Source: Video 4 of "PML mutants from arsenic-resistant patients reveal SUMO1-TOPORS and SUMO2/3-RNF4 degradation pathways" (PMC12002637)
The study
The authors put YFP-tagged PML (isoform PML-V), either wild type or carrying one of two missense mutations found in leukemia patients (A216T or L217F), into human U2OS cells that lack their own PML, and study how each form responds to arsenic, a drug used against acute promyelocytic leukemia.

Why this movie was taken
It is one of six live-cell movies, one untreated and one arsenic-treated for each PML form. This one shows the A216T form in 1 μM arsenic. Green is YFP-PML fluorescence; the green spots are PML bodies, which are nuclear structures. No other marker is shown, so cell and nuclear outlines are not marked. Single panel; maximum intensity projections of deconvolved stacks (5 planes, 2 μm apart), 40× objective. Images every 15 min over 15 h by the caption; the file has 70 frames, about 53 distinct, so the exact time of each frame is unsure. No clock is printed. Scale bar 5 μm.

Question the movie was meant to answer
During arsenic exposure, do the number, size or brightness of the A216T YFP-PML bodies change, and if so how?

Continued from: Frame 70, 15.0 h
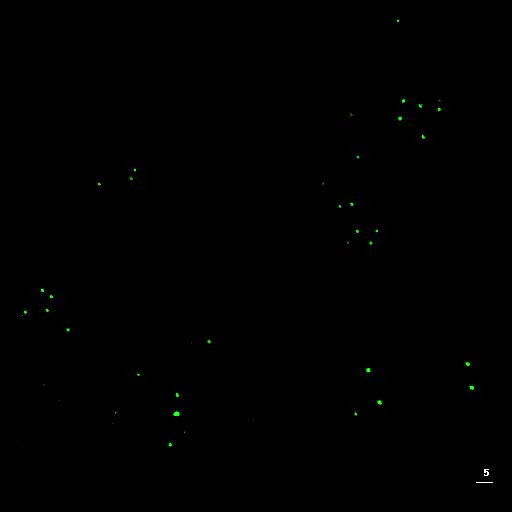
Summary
PML self-assembles into nuclear bodies, and in these cells the bodies must be built on A216T PML. They persisted through 15 h of arsenic, while moving and rotating nuclei carried them as sets. Bodies also remodelled. In the four-body group, two drew together (0.9–2.0 h), elongated and became compact by 2.5 h, and stayed one body until the nucleus neared the edge after 9 h, so fusion is likely. The lower-central nucleus went from three bodies at 0 h to four at 0.9 h, five from about 2.5 h and six from about 5.5 h, each newcomer starting small and growing. Its six bodies turned together until 10.5 h, then collapsed into about three large ones at 11.6 h. About fifteen, mostly small bodies in two groups followed by 13.4 h, probably mitosis and rebuilding in daughters. Weak bodies faded and returned, mostly as expected if they moved between widely spaced planes. The displayed final frame repeats the one at 12.5 h; the last reliable state is about 14.8 h. Times are approximate.

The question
A216T bodies show no change in number, size or brightness shared across nuclei. Visible bodies go from about 37 at 0 h to 45–49 at 14.1–14.8 h. Their total area falls by nearly half, but three bright nuclei that largely left view held about that much signal at the start. Among nuclei that stayed, the lower-central one gained body area (about a third by 8 h), the right-hand pair shrank by about a third after 8 h and one of its bodies partly recovered, and the three-body nucleus shrank and faded. The companion movies give the contrast: treated wild-type PML drops from 116 visible bodies to about 15 and loses about 86% of its body area, whereas untreated A216T stays near 50 bodies with no loss of area. A216T therefore clearly resists the clearance seen in wild type, though these are single fields with cells entering and leaving. Modest losses in some nuclei cannot be excluded with planes 2 μm apart and saturated large bodies. YFP also cannot report SUMOylation or arsenic binding.

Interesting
1. The lower-central nucleus doubled its bodies before its probable mitosis. An untreated A216T nucleus also went from three large bodies to six, through small newcomers that grew, so arsenic is not needed. In other work, PML bodies multiply in S phase by fission [PMC3533183], but here total body area rose and no splitting was resolved, so recruitment of PML to small new or budded bodies is at least as likely; confidence is moderate. Finer z-sampling with a PCNA reporter would test it.

2. Bodies collapsed into aggregates, then reappeared as many small bodies beside one outsized body, which shrank between 13.0 and 14.1 h. An untreated wild-type nucleus shows a similar collapse and rebuilding, so mitosis is likely; recycling is less certain. Other work found that two B-box 2 mutations from arsenic-resistant patients block mitotic aggregates, and that arsenic delays the return of PML to nuclei [PMC6721746]; A216T here appears to aggregate and rebuild within about an hour or two. Histone and nuclear-envelope markers, plus photoconvertible PML, would follow old aggregates into daughters.

3. Two bodies probably fused and rounded within about half an hour, suggesting that A216T PML can still rearrange. The merged body had about the size expected for their combined volume and did not re-separate for about 7 h. Other candidates were less secure, and one cluster that seemed to fuse showed a fourth body again by 12.5 h. Fast 3D imaging and FRAP in A216T and wild type, with and without arsenic, would test whether the mutation or drug alters this mobility.

